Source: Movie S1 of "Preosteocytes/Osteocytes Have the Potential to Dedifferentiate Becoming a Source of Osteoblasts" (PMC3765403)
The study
The authors use transgenic mice to label and trace mature bone-lineage cells (preosteocytes/osteocytes), and test in culture and after implantation whether such cells can change their state. Femurs and tibias of 2-3-month-old mice are flushed of marrow, minced into chips (<1 mm), digested with trypsin and collagenase to strip surface cells, and cultured on plastic.

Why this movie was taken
It follows live chips from Dmp1Cre/Ai9 mice in basal medium. Red is tdTomato (Ai9 reporter), switched on permanently in cells, and their progeny, in which the Dmp1 promoter has driven Cre; it records past, not necessarily current, Dmp1 promoter activity. Unlabelled cells are not visible in this channel. Single panel, widefield fluorescence (TRITC filter), 37°C. Images were taken every 40 min for 48 h, starting 72 h after plating. The file has 354 frames, more than that schedule gives (about 73), so the real time per movie frame is unsure. No printed clock or scale bar; magnification not stated.

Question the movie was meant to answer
What do the tdTomato-labelled cells in and around the bone chips do over the imaging period, and where are they found?

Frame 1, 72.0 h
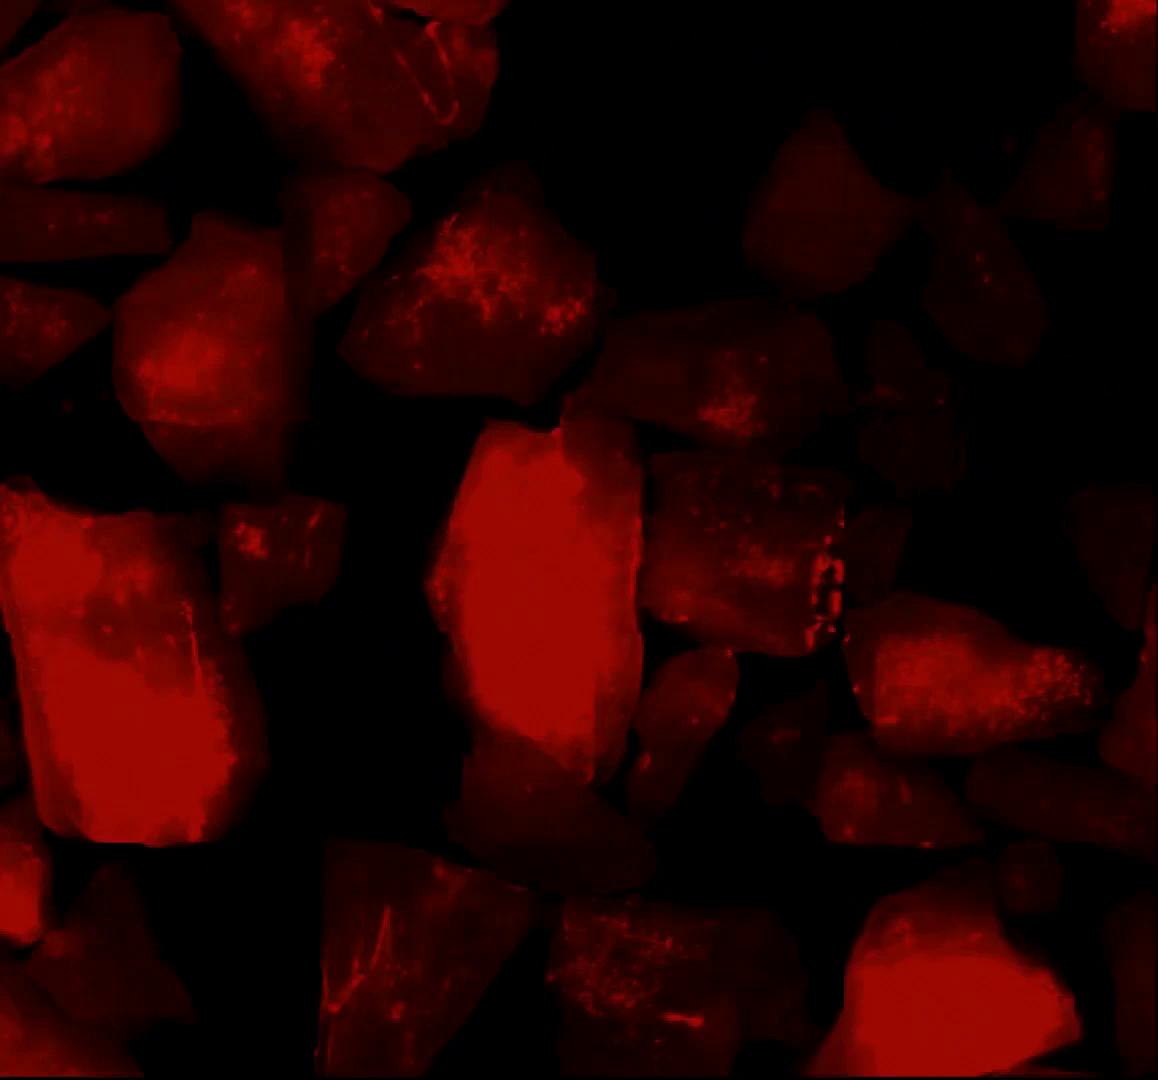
Each chip is a fragment of mouse cortical bone, a mineralised matrix in which osteocytes sit in lacunae. In intact bone these cells, descended from osteoblasts, are walled in, joined to each other and the surface by dendrites in canaliculi, and they sense load and direct remodelling. Dmp1 switches on as osteoblast-lineage cells mature and become embedded, so Cre has permanently marked these cells and their descendants with tdTomato. In other work on Dmp1-Cre/Ai9 mice, osteoblasts on the bone surface were marked too [PMC5282469], so the label alone does not identify an osteocyte. Flushing and digestion should have removed marrow and most surface cells, and cutting has exposed matrix and opened channels. The experiment asks whether cells with this history stay entombed or leave the bone.

At three days after plating, nearly all the labelled population is still housed in the bone. The one clear exception is a small soft-edged body in the gap above the large chip, with no visible bone around it, perhaps a cell already on the plastic or a loose one. Fine puncta cluster in several chips, as expected for osteocytes in lacunae, while bright lines and a beaded row at one chip edge are probably labelled cells along vascular channels or cut surfaces. Some chips hold few bright points over a haze that may be scattered light or bone autofluorescence, and a few saturate, so their cells cannot be counted. Unlabelled cells could already occupy the dark plastic unseen.

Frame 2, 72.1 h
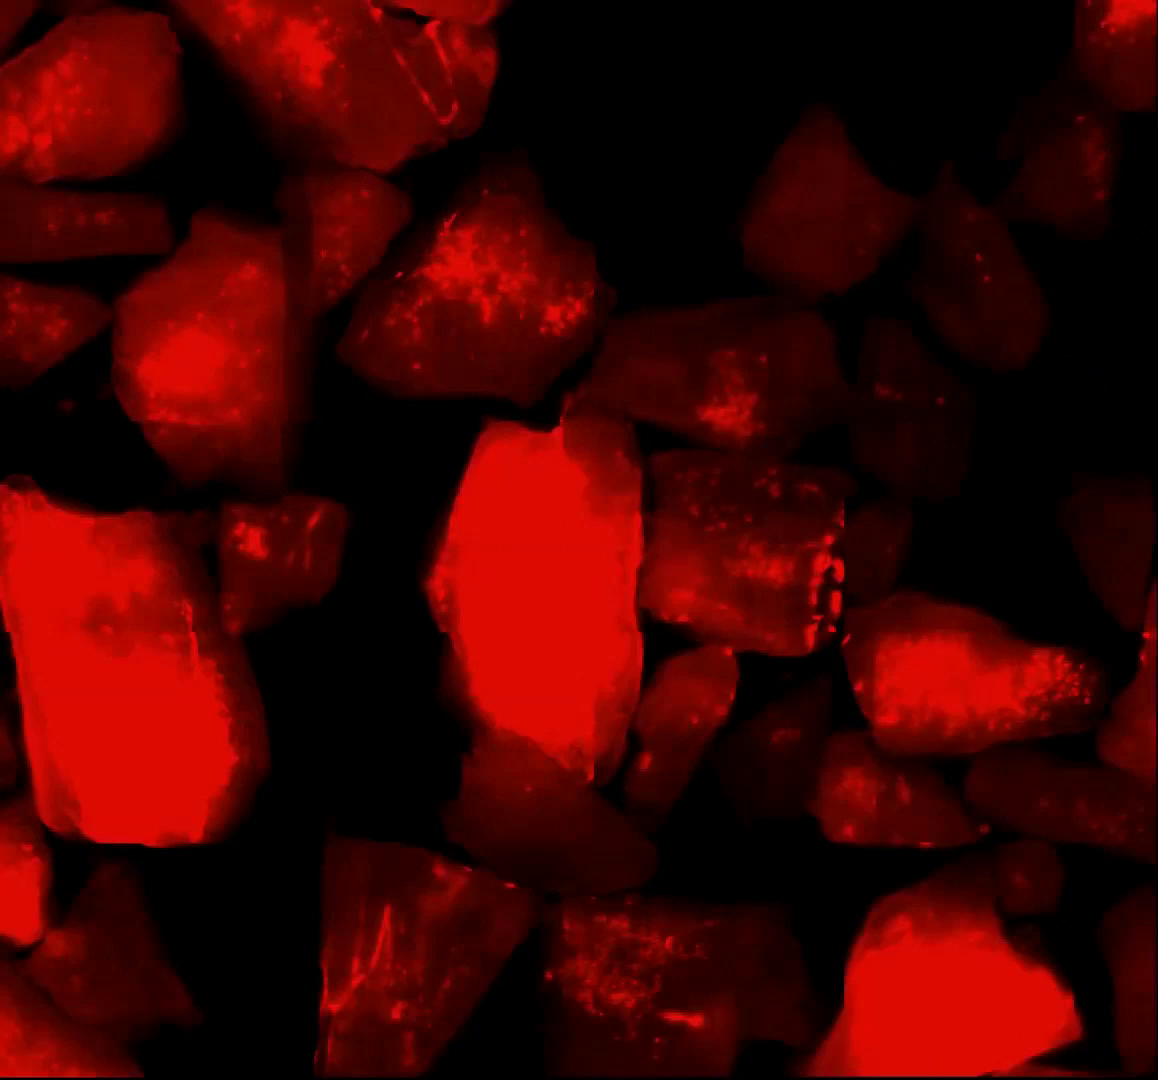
The labelled cells have not visibly moved, divided or left the bone: the same puncta, lines and beaded row keep their places, and the lone body in the gap above the large chip stays put. That is expected over so short a step, since osteocytes are held by mineral and even a freely crawling cell would cover little ground.

Every chip brightens together, including the hazy ones, so this is a change in exposure or a fade-in rather than new tdTomato; cells making more protein would brighten individually and over hours. The brighter view does reveal sparse puncta in several chips that had looked almost empty, probably labelled osteocytes deeper in the matrix or with less reporter, and a second soft body at the rounded chip's edge beside that gap. Dmp1-lineage cells are therefore housed in more of the fragments than the first frame suggested. The other gaps show no labelled body even in this bright view, which makes it the better baseline for judging any later exit.

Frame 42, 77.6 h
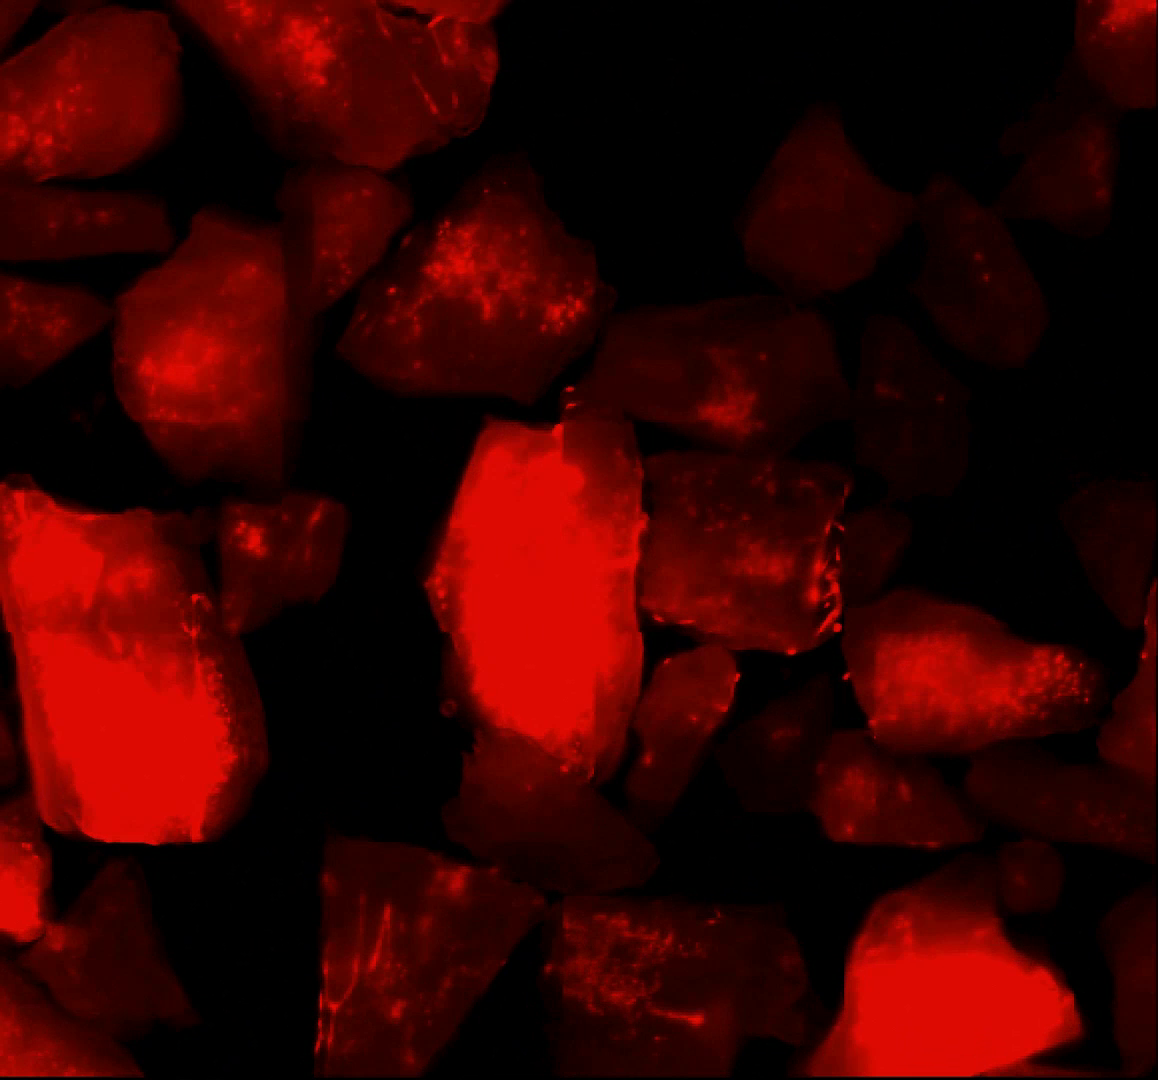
Two labelled populations now separate: cells held inside the matrix and cells free to move at bone surfaces. Interior puncta keep their pattern in most chips, as expected for osteocytes in lacunae. At the edge of the squarish chip, however, the beaded row loosens from plump blocks into thinner, elongated cells in new positions. On the flank of a neighbouring chip, small spindle-shaped cells change position and shape from frame to frame. This supports the earlier guess that the beaded row lies on a cut surface, and shows that some cells there are alive and motile, probably pulling along by actin-based crawling. Whether they came out of lacunae or survived digestion at the surface cannot be told.

In the gap above the large chip, the soft body at the rounded chip's edge moves clear of that edge from about 76 h and approaches the lone body already there, perhaps a first cell leaving bone, although loose cells could drift. Small labelled bodies also sit just beyond the upper corner of the saturated central chip. The rest of the plastic is still almost empty. Chips dim together, so bleaching or illumination is likelier than reporter loss.

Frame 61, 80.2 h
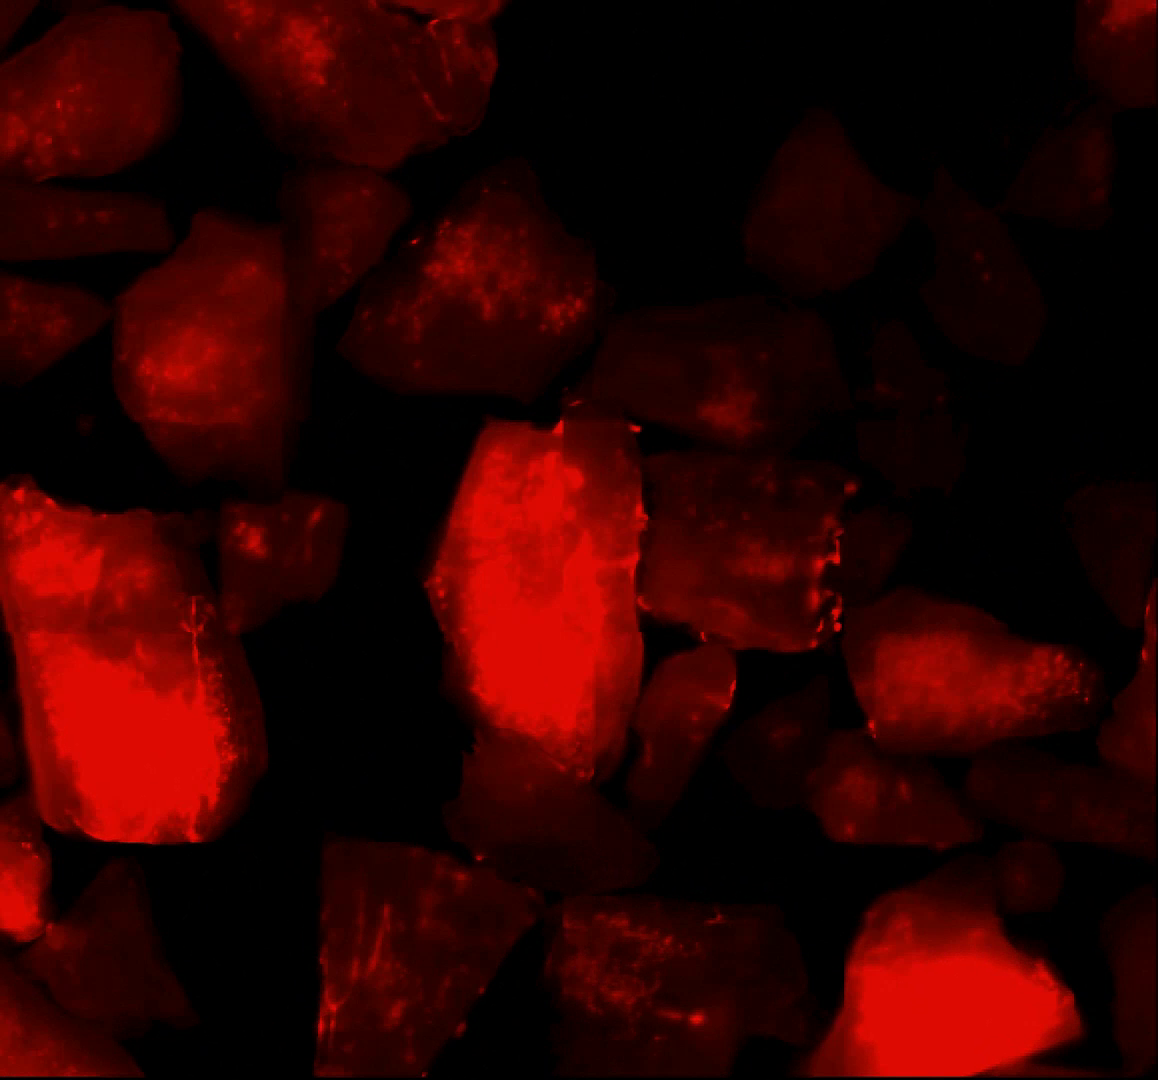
Labelled surface cells are crawling and changing shape along the bone edges. On the squarish chip's cut edge, the slender cells become shorter, separated bodies with a few thin bridges between them. This probably reflects cells retracting and re-spreading as they shift their adhesions; rounding before division is possible, but no cell is seen to split. A small bright cell on the flank of the neighbouring puncta-rich chip keeps changing position along the rim, and labelled bodies now show at the central chip's other upper corner and along the slanted edge of a wedge-shaped chip below.

In the gap above the large chip, the two bodies meet by about 78.7 h, and only one, round and soft-edged, is distinct at 80.2 h. They may have come together, or one may have lifted away or left focus. The bodies beyond the central chip's first corner remain close to it, so they do not yet support exit. Interior puncta hold their pattern, as expected of osteocytes confined in lacunae. Chip brightness rises briefly before falling, so changing illumination explains the dimming better than bleaching alone.

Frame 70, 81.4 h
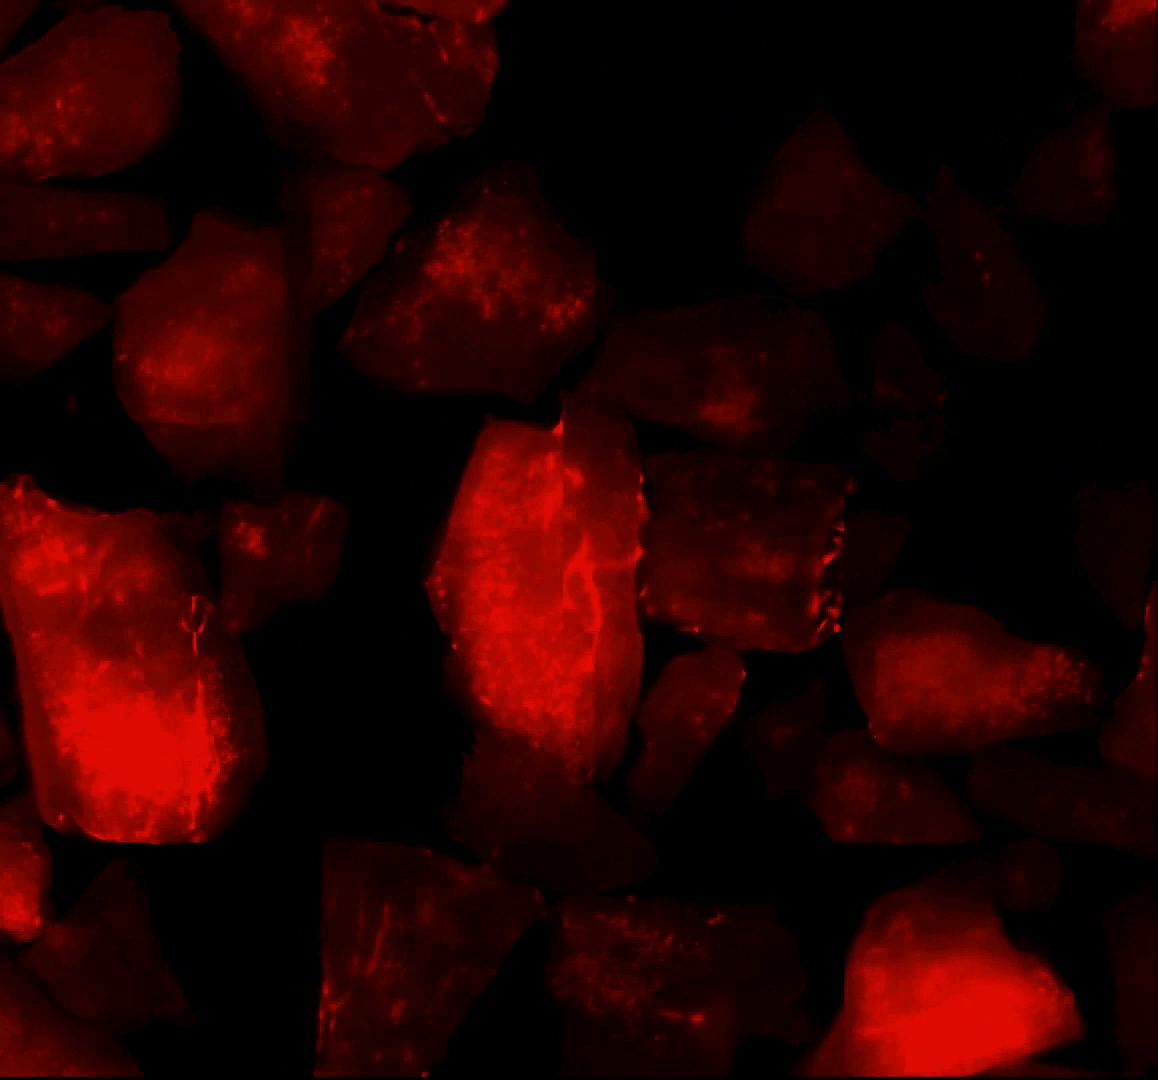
The labelled cells on exposed bone surfaces keep remodelling their shape while staying attached to the bone. On the squarish chip's cut edge, the separated bodies become short, slanted spindles, so the earlier shortening was probably part of a retract-and-respread crawling cycle and not a lasting rounding; no division is seen. Along the small elongated chip's rim, the labelled streak shortens to a compact spot nearer its tip, and the body at the central chip's second upper corner is no longer evident there. The single body in the gap above the large chip remains, slightly shifted, and no other labelled cell has clearly moved onto open plastic.

Interior puncta hold their pattern. Lower, fluctuating illumination unmasks a branched bright line in the central chip that reaches its cell-lined edge, and the fork in the large chip nearby also persists. Both are probably labelled cells along vascular canals, a possible route to the surface, though no cell is seen using it. The bodies at the central chip's first corner lie on an apparent image-tile seam, so they were weaker evidence of exit than I suggested.

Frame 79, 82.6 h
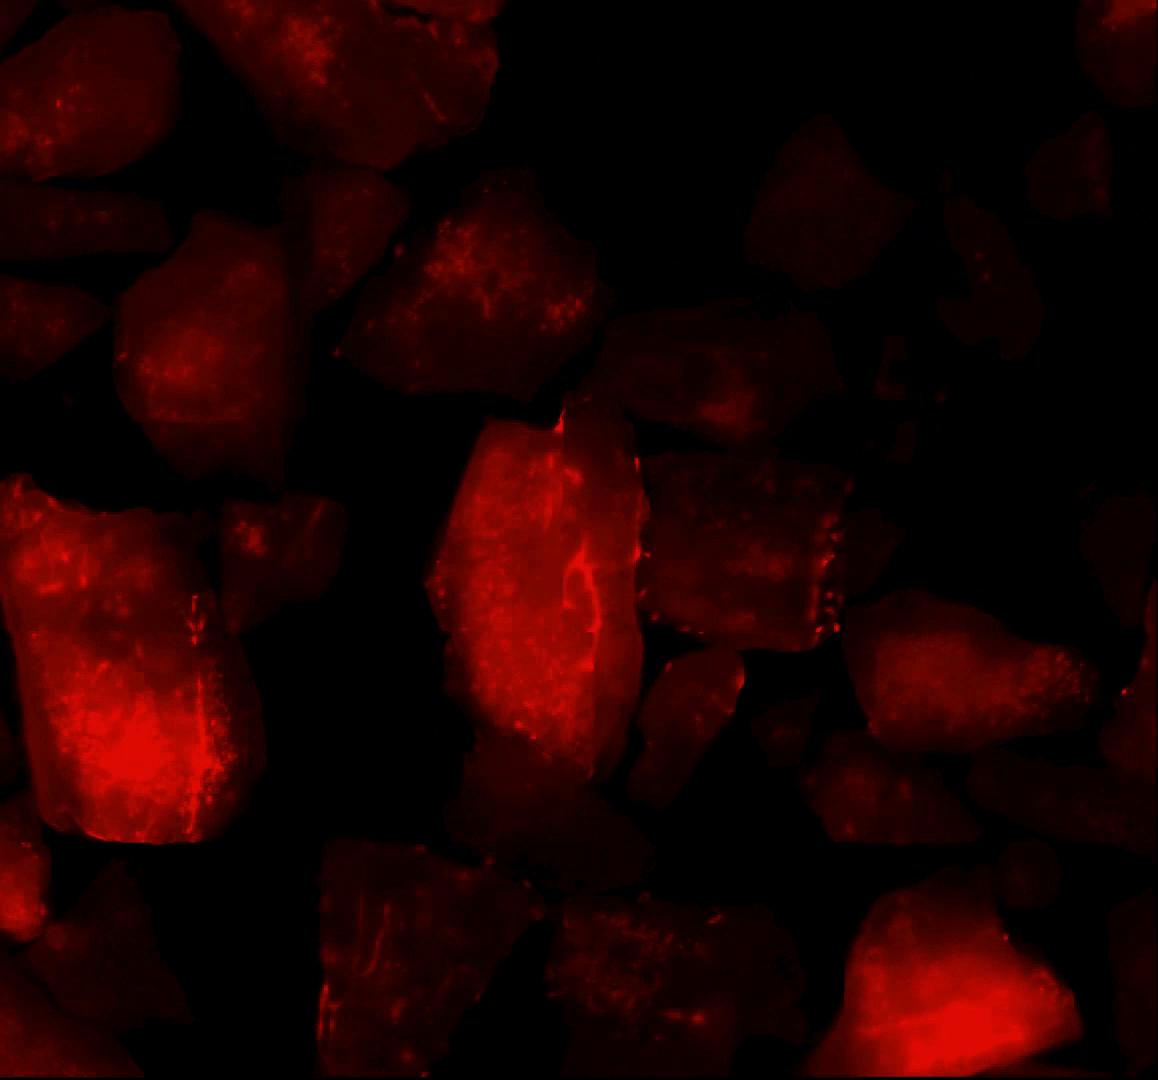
Labelled cells on the exposed bone surfaces are still reshaping while attached to it. On the squarish chip's cut edge, the slanted spindles contract into short, mostly rounded bodies, returning towards the compact form seen at 80.2 h, while a longer inner file persists beside them. This supports repeated cycles of spreading and retraction, probably driven by actin and myosin as adhesions turn over, though stress or rounding before division could look similar; no cell visibly splits. Compact bodies also line this chip's other edges, and others sit at the puncta-rich chip's pointed corner, along the wedge-shaped chip's slanted edge and on the upper flank of the bright chip at the lower border. Surface-associated labelled cells are therefore widespread. On open plastic, only the body above the large chip is evident, now fainter and smaller.

Interior puncta and the fork in the large chip keep their places, as confined cells should. The central chip's canal-like line also persists; its side branch fades as all chips dim, so cell loss or movement there cannot be inferred.

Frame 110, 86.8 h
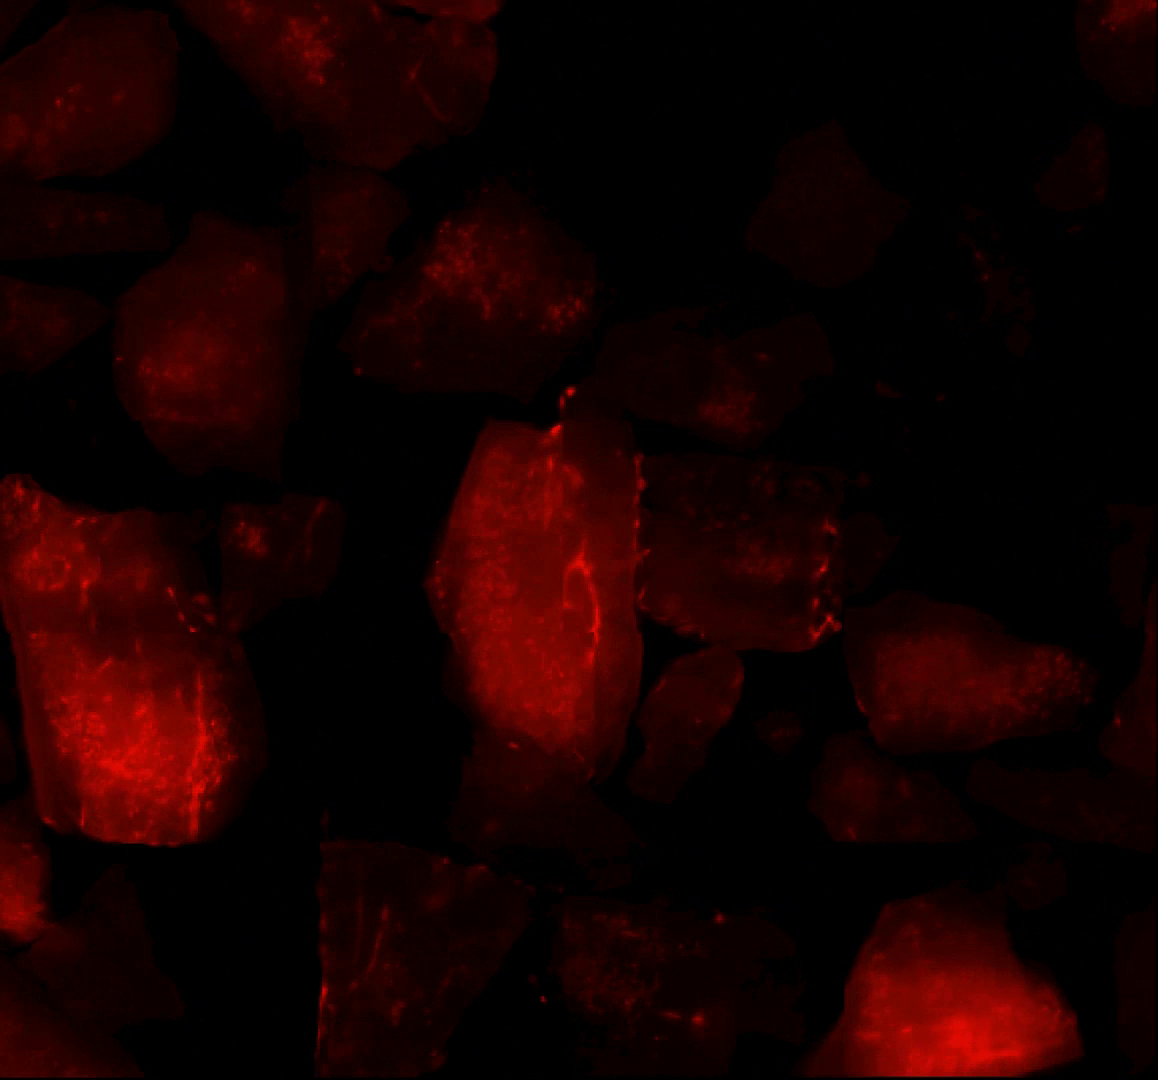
Labelled cells on the bone are now clearly migrating as individuals. On the large chip, the fork opens from a narrow stack into a V by about 84 h. Its arms then swing apart and drift up the flank, ending as separate slender cells. I earlier took this fork for a fixed canal lining; it is instead a group of motile cells, probably on the surface or in an open space, since mineral would block such sideways movement. The straight line below it and most interior puncta hold their places, as confined cells should.

On the squarish chip's cut edge, the bodies stretch into a thin file by about 85.5 h and partly break up again, supporting repeated spreading and retraction. At the central chip's first upper corner, a labelled body separates visually from the bone-edge signal beside the seam and may be crossing to the neighbouring chip.

Faint labelled bodies are also appearing over open plastic. In the gap above the large chip, the single body turns slender and others come into view beside it, and two small bodies lie in the gap next to the lower puncta-rich chip. The bright view at 72.1 h showed no bone in either place, so these are probably cells on plastic, though where they came from is unseen.

